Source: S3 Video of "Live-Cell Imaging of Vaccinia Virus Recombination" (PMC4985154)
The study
Vaccinia virus replicates its DNA in the cytoplasm, in structures called factories. The authors use fluorescent DNA-binding proteins and live spinning-disc confocal microscopy to follow viral DNA and to time when reporter genes, intact or reassembled by recombination, are expressed.

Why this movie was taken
It is the control with an intact reporter, needing no recombination. BSC-40 cells (African green monkey kidney) constitutively make EGFP-cro, which binds cellular and viral DNA. They were infected (MOI 5) with VACV pE/L-mCherry-cro, which carries a complete mCherry-cro gene, also DNA-binding, under a synthetic early-late viral promoter. Left panel: EGFP-cro (labelled GFPcro); middle: mCherry; both inverted greyscale, so darker means brighter signal. Right: merge, EGFP green, mCherry red. Red detector gain was set high enough for fainter signals in other experiments. Images every 5 min, 40× objective; printed clock (h:mm) runs from 1:10 to 10:00 after infection. Some frames are repeated; the authors added arrows. No scale bar is visible in the first or last frame.

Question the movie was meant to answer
When and where do the EGFP-cro and virus-encoded mCherry-cro signals appear in infected cells, and how do they change over time?

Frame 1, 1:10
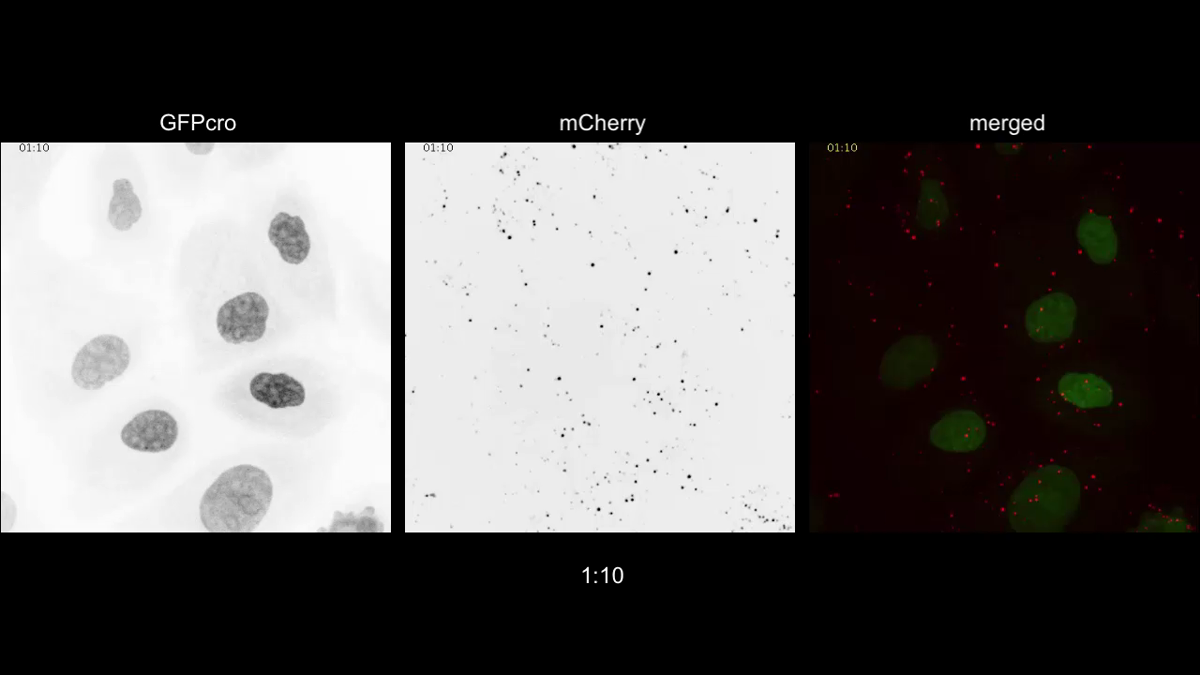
Vaccinia is a DNA virus that never needs the nucleus to copy its genome. After entry, its cores carry their own transcription machinery and make early mRNA. The cores then uncoat, and the released genomes replicate in cytoplasmic factories, where intermediate and late genes are switched on. These BSC-40 cells supply EGFP-cro, which marks whatever DNA is accessible, while the virus supplies an intact mCherry-cro gene. Because its promoter is early-late, some reporter could be made before replication and more from newly copied templates. With no recombination needed, the movie sets the baseline timing for expression.

At 1:10 the cells are still in a pre-factory state. EGFP-cro sits on host chromatin, giving mottled nuclei with darker, unlabelled patches that are probably nucleoli, and only a weak cytoplasmic haze; nuclei differ in intensity, probably from unequal EGFP-cro expression. No cytoplasmic DNA focus stands out, so any incoming genomes are too small or too enclosed to detect.

mCherry shows scattered puncta, roughly two hundred clear ones in the field, but no nuclear staining, which newly made DNA-binding protein should eventually produce. The puncta are therefore probably not new expression. Inoculum material carrying mCherry-cro from the previous host is the likeliest source: companion infections with viruses that make no detectable mCherry-cro lack such puncta at the same clock time, which argues against autofluorescent vesicles, although display settings may differ between recordings.

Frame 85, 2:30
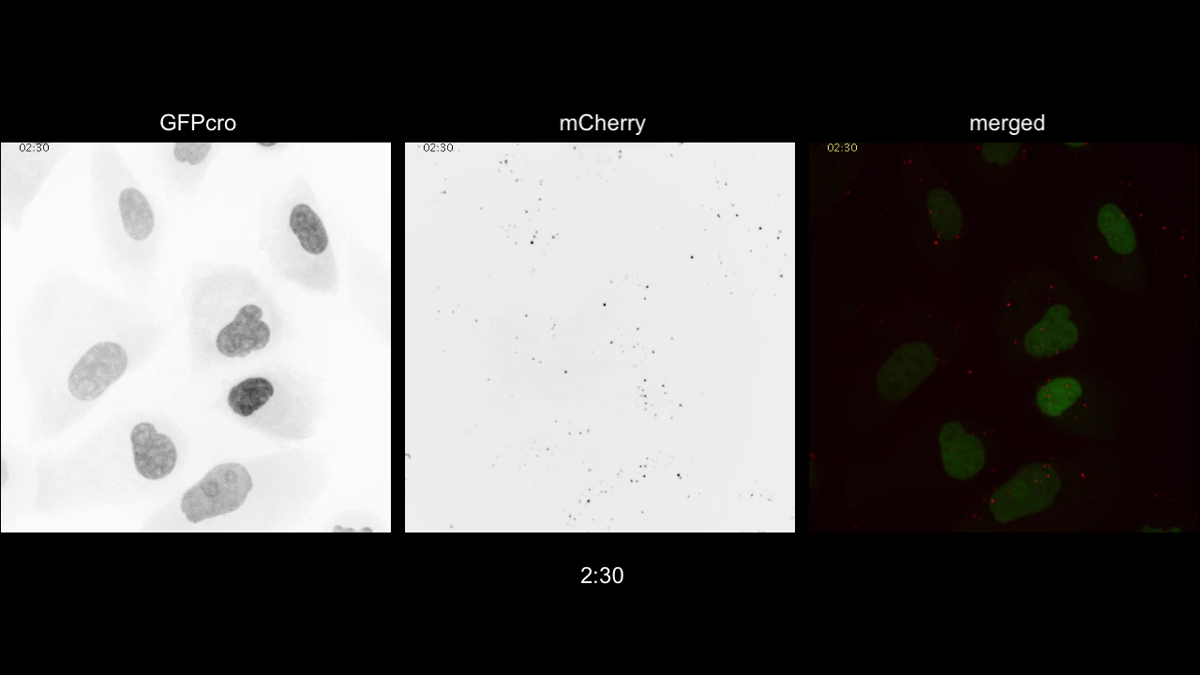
The infection is still in its pre-factory phase as far as these markers show: at 2:30 EGFP-cro remains on host chromatin, with no distinct cytoplasmic DNA focus. Uncoating and early transcription are probably under way, and replication may even have begun, but below what this reporter can resolve.

No mCherry-cro has accumulated in nuclei or cytoplasm. Instead, the original puncta become fewer and fainter throughout the interval, which supports the view that they were not accumulating new reporter. Carried-over particles coming apart or being degraded would explain the loss, but so would bleaching or focus drift.

The host cells are changing shape and position. The central nucleus becomes deeply lobed by 1:45 and stays so, and a neighbour indents by 2:30, while nuclei shift and turn. Cytoskeletal forces are probably deforming them. Vaccinia early proteins are known to promote contraction and motility, but ordinary cell movement could do this too, and there is no uninfected comparison here.

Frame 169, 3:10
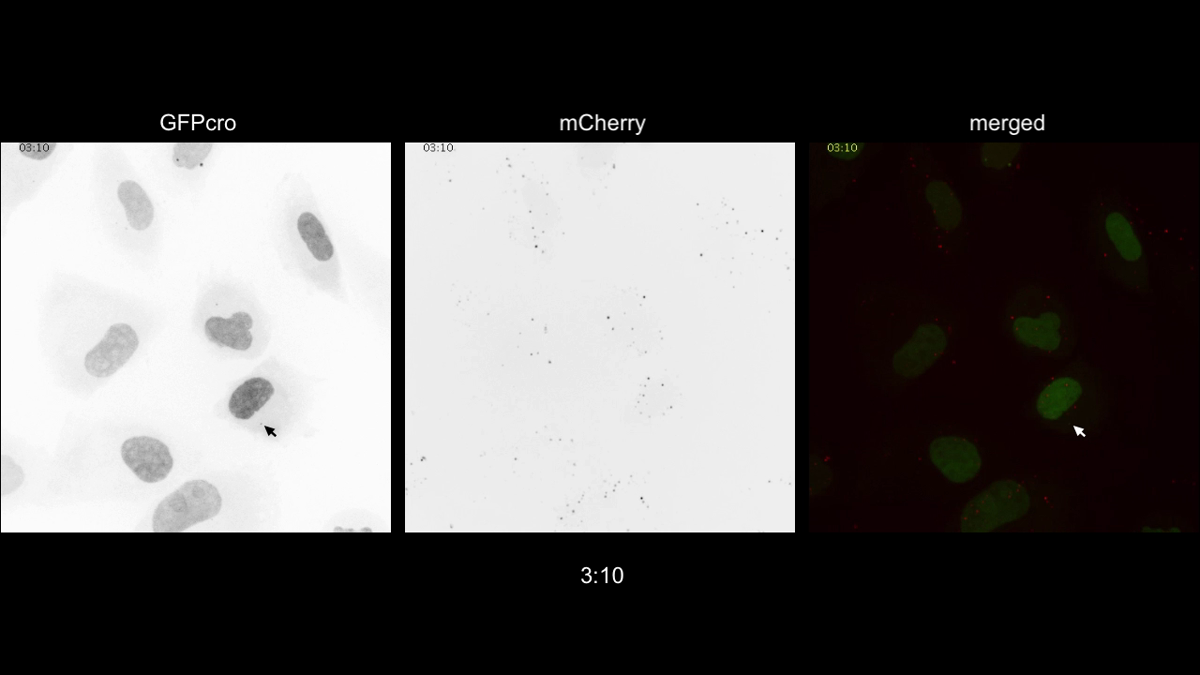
Viral DNA is becoming visible as replication gets going. EGFP-cro now marks tiny cytoplasmic foci outside the nuclei: one appears in the cell with the lobed nucleus by 2:50 and persists, one appears beside the nucleus at the upper edge at about 2:45 with a second by 3:05, and the authors' arrow marks a faint one near the most strongly labelled nucleus at 3:10. The upper-edge focus brightens several-fold from 2:50 to 3:10, as expected if an uncoated genome copies itself locally and offers cro more and more binding sites; in other work each factory begins as a single infecting particle (PMC6964908). The other points are still too small to tell replication from mere exposure.

mCherry-cro is already being made, and it goes to host chromatin first. A faint nuclear haze appears in the upper-edge cell from 2:35, about ten minutes before its first focus, and in the upper-left, strongly labelled and lobed cells from about 2:55. Companion infections without detectable mCherry-cro show no such haze despite bright EGFP-cro, so bleed-through is unlikely. This is probably early-phase protein, made before or as factories become visible, when nuclear DNA is the main target available. The round nucleus has none. The carried-over puncta keep fading.

The neighbour's nuclear indentation smooths out by 2:50, so that deformation was reversible, while the central nucleus stays lobed.

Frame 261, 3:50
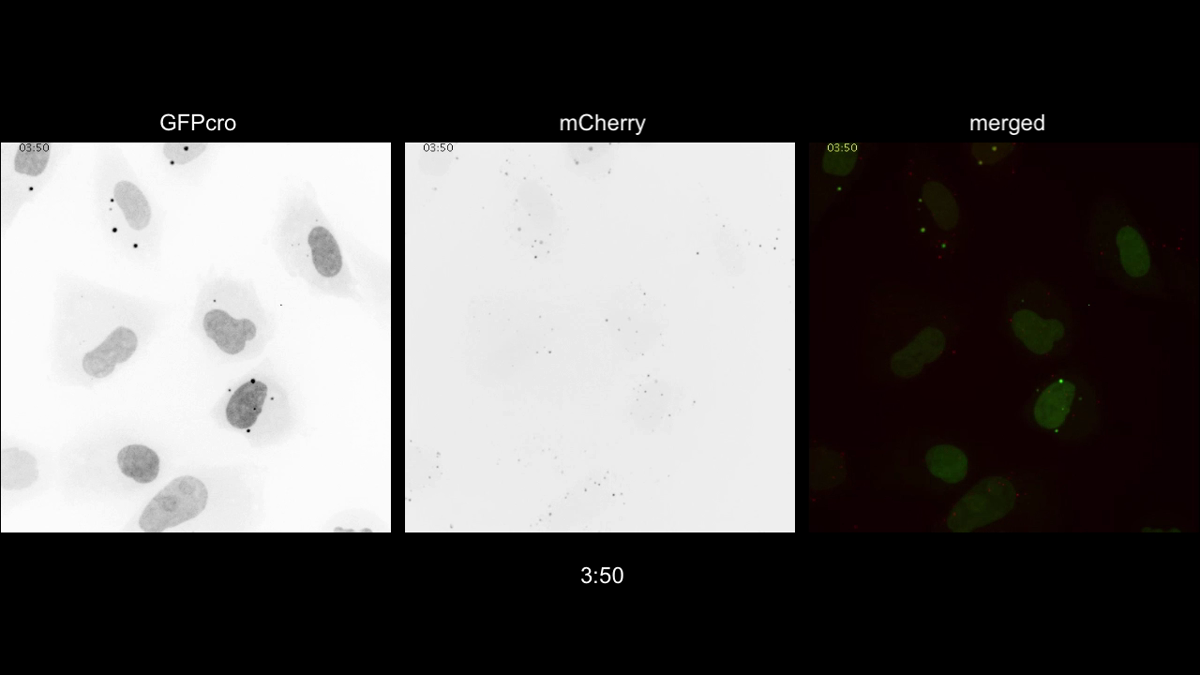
Viral DNA replication now spreads through the group: EGFP-cro foci grow in several cells. They are still tiny at 3:25 in most, but by 3:45 the most strongly labelled cell has about six, and others enlarge around the upper nuclei. Several foci per cell fits an MOI of 5, with each probably founded by one genome.

By 3:50 two adjacent foci at that nucleus appear as one larger focus. They may have fused, as factories are known to do, or may simply overlap. Another moves from over the nucleus to outside its edge, so it probably lay above or below the nucleus in the cytoplasm.

mCherry-cro accumulates in two places. Nuclear haze strengthens in the upper cells and begins in the large lower cell by about 3:30, before any focus is visible there, so early expression can precede detectable replication. On factories, mCherry points match both upper-edge foci by 3:20, roughly 20 to 30 minutes after those foci appeared, and brighten with them. In the strongly labelled cell, where the authors' arrows pair a focus, the match is only faint at 3:50. New reporter is evidently binding factory DNA, although older puncta persist elsewhere.

Infection is asynchronous: the lobed cell keeps one small focus, the cell to the right gains a few tiny points by 3:45, and the round-nucleus cell shows neither focus nor reporter.

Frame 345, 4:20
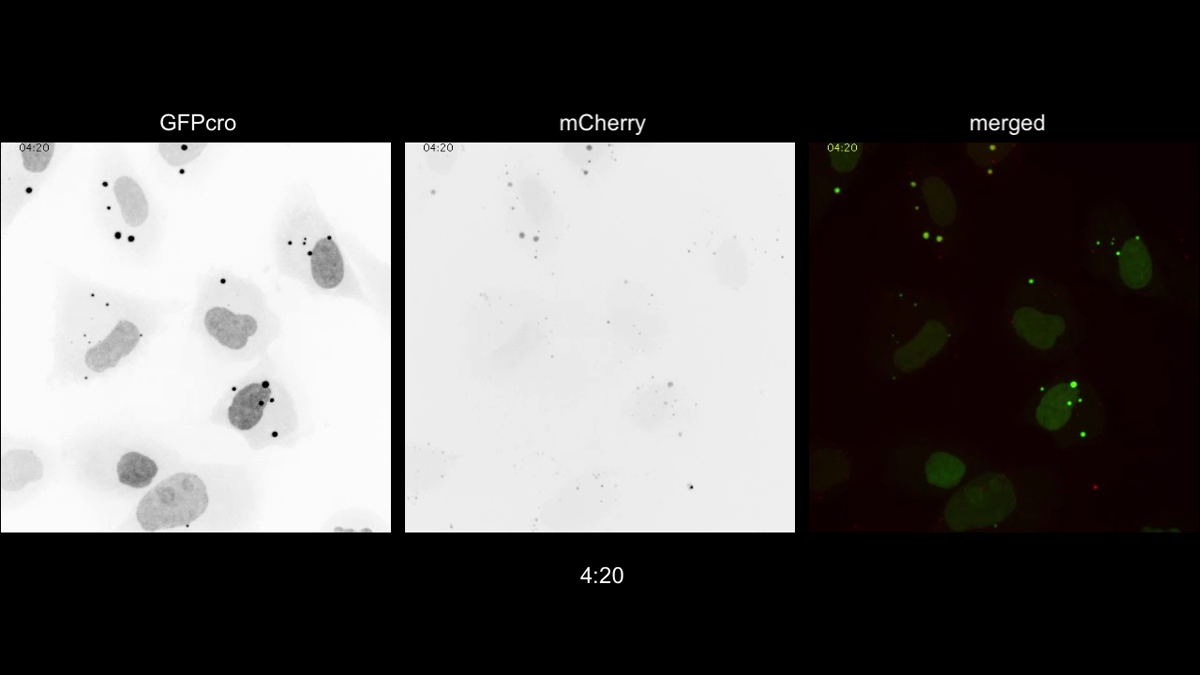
Viral DNA replication is now under way in most of the cells in view. In the most strongly labelled cell the EGFP-cro foci stay at about five while each enlarges, as expected if each factory amplifies its own founding genome. The lobed cell's single focus also grows. The cell with the elongated nucleus and the cell to the right, which had only tiny points at 3:50, have roughly five foci each by 4:20. The large lower cell shows its first clear focus only at about 4:20, some 50 minutes after mCherry-cro haze began in its nucleus. The round nucleus low in the group still has neither, so onset differs between cells by more than an hour and a half.

Factories also move: one leaves the edge of the strongly labelled nucleus, and two in an upper cell draw close but remain separate. Microtubule transport or cytoplasmic flow could do this.

mCherry-cro strengthens on the larger factories, most clearly in the upper cells, with faint nuclear haze. Viral reporter is accumulating and binding DNA, but its total remains low. An isolated mCherry point without EGFP-cro near the large lower cell is probably not a factory.

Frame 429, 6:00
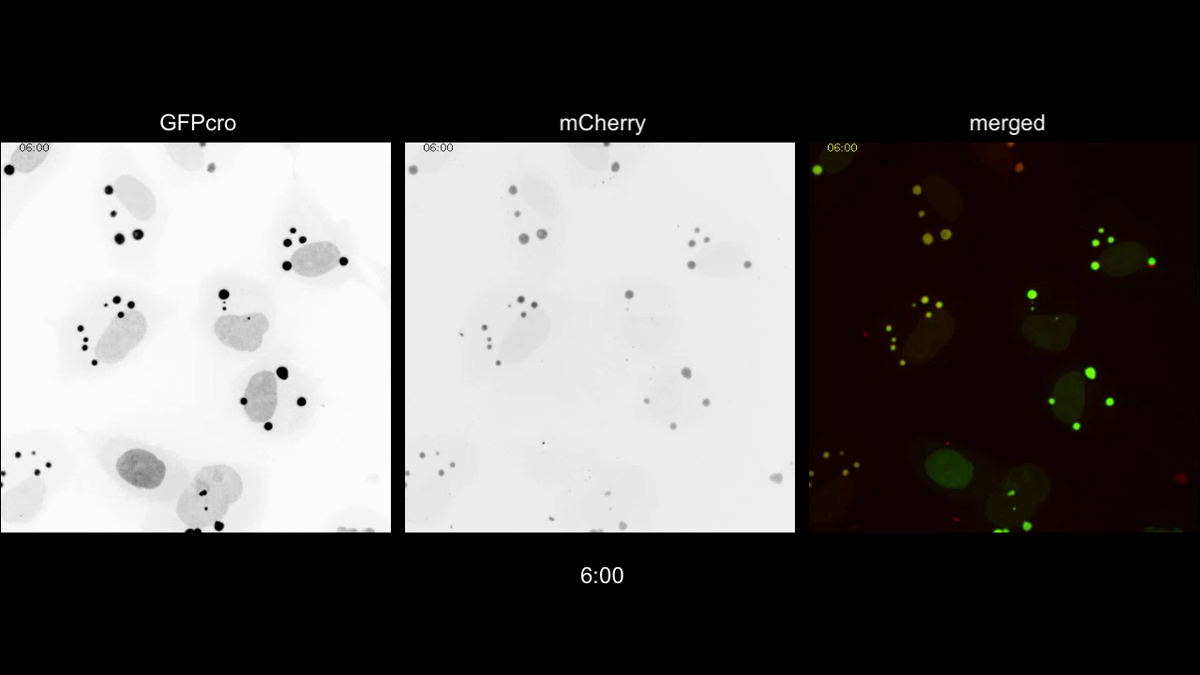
Vaccinia factories are now enlarging by continued replication and, in places, by coalescing. In the strongly labelled cell, a smaller factory stays close to the largest from 4:55 to 5:25, touches it at 5:35, then becomes part of one lobed body by 5:40, leaving four. That probably is fusion, which would bring DNA from different founding genomes together, although this intact reporter does not need it. Late starters continue: foci multiply in the large lower cell and the lower-left cell from about 4:55, while the lobed cell adds small foci that lag far behind its first.

mCherry-cro now marks most factories. In the upper-left and strongly labelled cells its brightness rises until about 5:30 and then levels off to 6:00 although the factories keep growing, and the upper-left nucleus's haze is also flat. Expression seems to pause between an early burst and any late phase, or to only keep pace with new DNA.

EGFP-cro fades by roughly 40% from nuclei of factory-bearing cells, but hardly at all from the round, factory-free nucleus. This argues against bleaching as the main cause; viral DNA is probably drawing cro off host chromatin, with host shutoff perhaps limiting resupply. The round-nucleus cell is infected all the same: a very faint mCherry-cro haze rises in its nucleus from about 5:20. It is probably in the early phase, with replication delayed.

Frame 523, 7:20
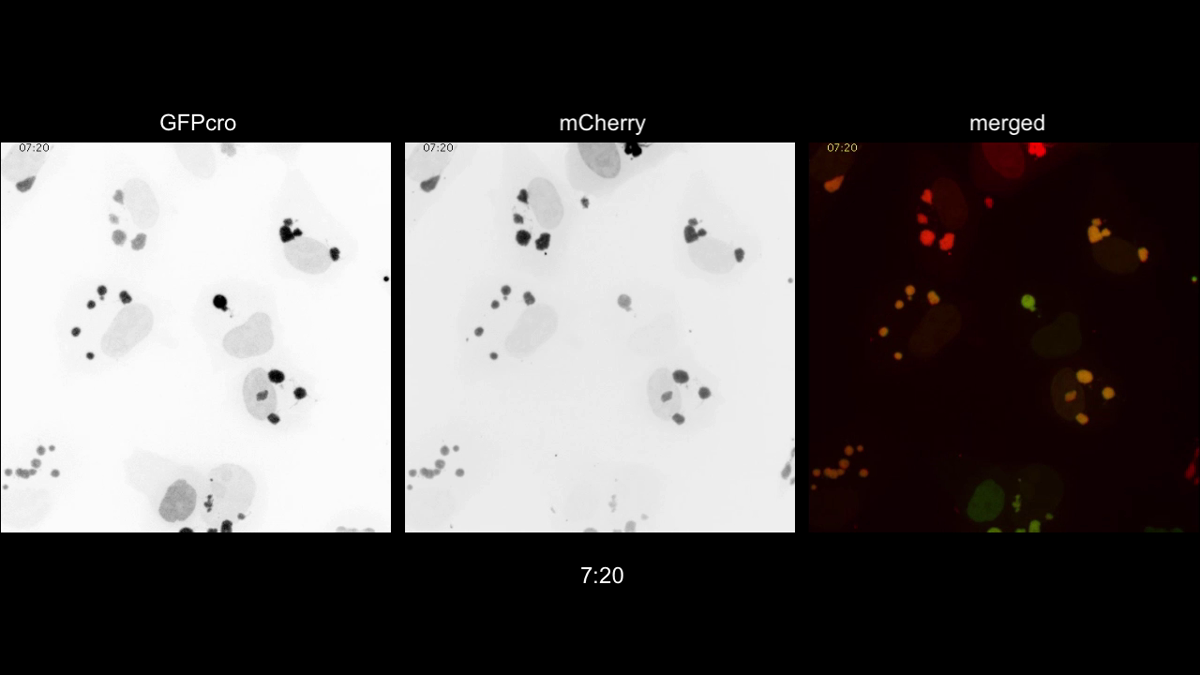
Infected cells are now entering late infection: viral reporter accumulates quickly while the factories merge and lose their compact shape. After the plateau, mCherry-cro climbs on the upper-edge factories from about 6:00, the upper-left ones from 6:35, and the strongly labelled and upper-right ones from about 6:45, and it also fills the leading nuclei. Its promoter, active late, is probably firing from many replicated templates, producing more protein than factory DNA alone captures. The lobed cell's factory is still at its plateau and EGFP-rich, so progress is uneven.

In the upper-left cell, EGFP-cro on the factories is already fading from about 6:05 while mCherry-cro there is still flat. The DNA is evidently still present, so a limited host pool spreading over enlarging factories is a better first explanation than displacement by viral cro, which may add to the loss later.

Neighbouring factories in the upper-right cell and beside the elongated nucleus touch by 6:35 and form joined bodies by 6:55. By 7:15 many factories have ragged outlines, and fine threads labelled by both cro proteins leave some of them; in other work, factories become irregular as the cell's ER wrapping is consumed for virion assembly (PMC6964908), although neither is visible here.

The round-nucleus cell still shows no clear factories, but its nuclear mCherry-cro haze keeps slowly rising, so it remains in a prolonged early phase.

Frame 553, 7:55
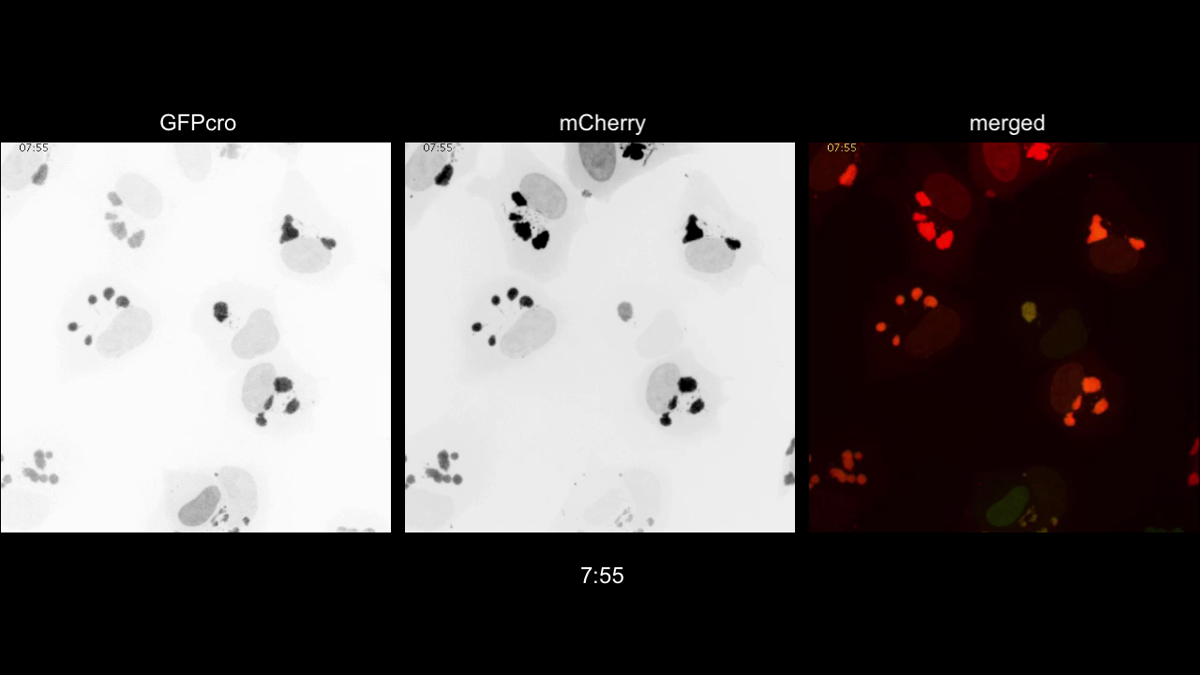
Late viral gene expression is now spreading beyond the leading cells: mCherry-cro climbs steeply on factories in the upper-right, strongly labelled and five-factory cells, as the upper-left cell's did earlier. The lobed cell still lags; its enlarging factory shows only weak, nearly constant mCherry-cro. In the round-nucleus cell the nuclear haze is now plain by 7:50, still without a clear factory, so viral protein is being made there ahead of any visible viral DNA.

EGFP-cro fades on all these factories, including the lobed cell's, which loses about a quarter of its brightness while its mCherry-cro barely changes. Displacement by mCherry-cro therefore cannot be the whole explanation, and companion infections that make no detectable mCherry-cro pale in the same way. The round, factory-free nucleus fades by only about a tenth, so bleaching is probably minor; spreading of a limited host pool over more DNA fits best.

Factories become angular and move closer together. In the strongly labelled cell, the one overlying the nucleus shifts to its edge, and the upper-right cell's joined body tightens into a wedge. Fine threads and specks multiply between the upper-left factories and beside the elongated nucleus. Those beside the elongated nucleus carry EGFP-cro as well as mCherry-cro, so they are probably viral DNA leaving or linking factories, perhaps destined for virions, but this resolution cannot tell.

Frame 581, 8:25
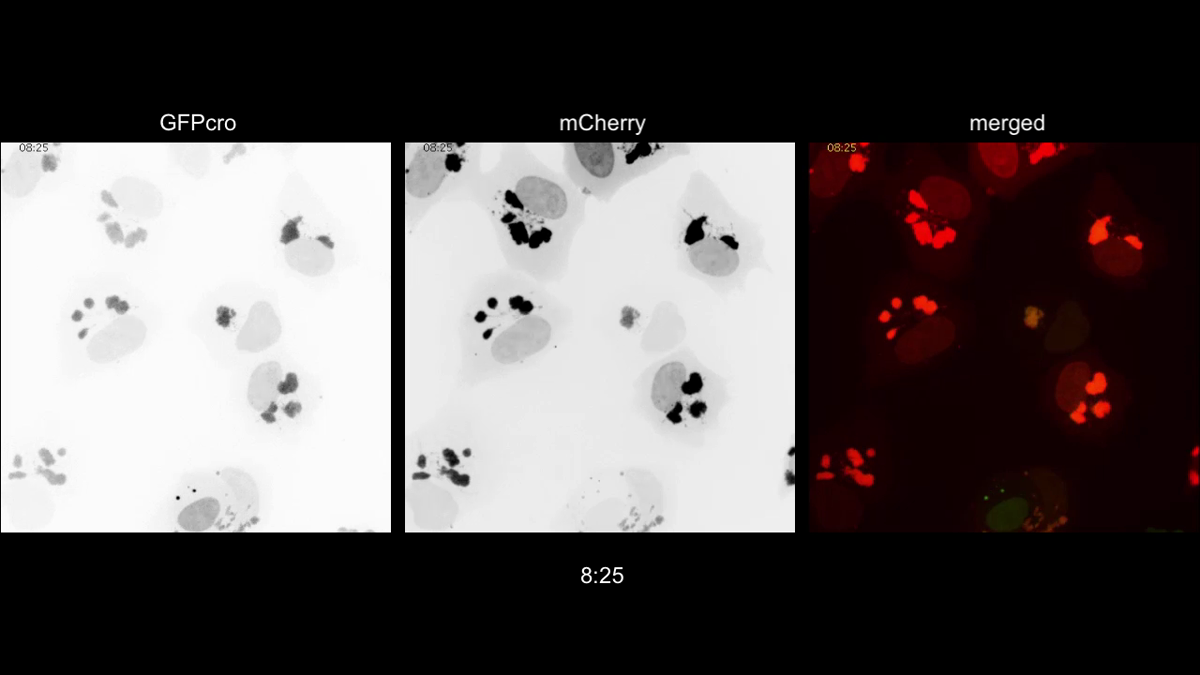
The round-nucleus cell has finally begun to show viral DNA. Two EGFP-cro foci, barely detectable at 8:00, are clear beside its nucleus by 8:10 and sharpen several-fold by 8:25, while mCherry-cro is only just becoming detectable on them. Reporter came first here, not DNA: nuclear mCherry-cro had been rising since about 5:20, more than two and a half hours before the foci. The cell therefore entered early expression long ago and was slow to start replicating. Because that early expression began before any cell in view entered its late surge, infection by progeny from these neighbours is unlikely. Few incoming genomes or slow uncoating could delay it; in other work, the step from early to late expression is slower at low MOI (PMC11347022).

Elsewhere factories keep coalescing. The two nearest the elongated nucleus meet by 8:05 and stay joined, and in the strongly labelled cell the small central factory joins the lowest. The elongated-nucleus cell's factories trail threads toward a shared spot beside the nucleus, possibly because DNA is pulled along microtubules toward the centrosome.

mCherry-cro specks multiply between the upper-left factories, and reporter rises in the lower-left cell. The lobed cell's factory turns granular by about 8:10, just as its mCherry-cro leaves its long plateau, so loosening does not require abundant reporter.

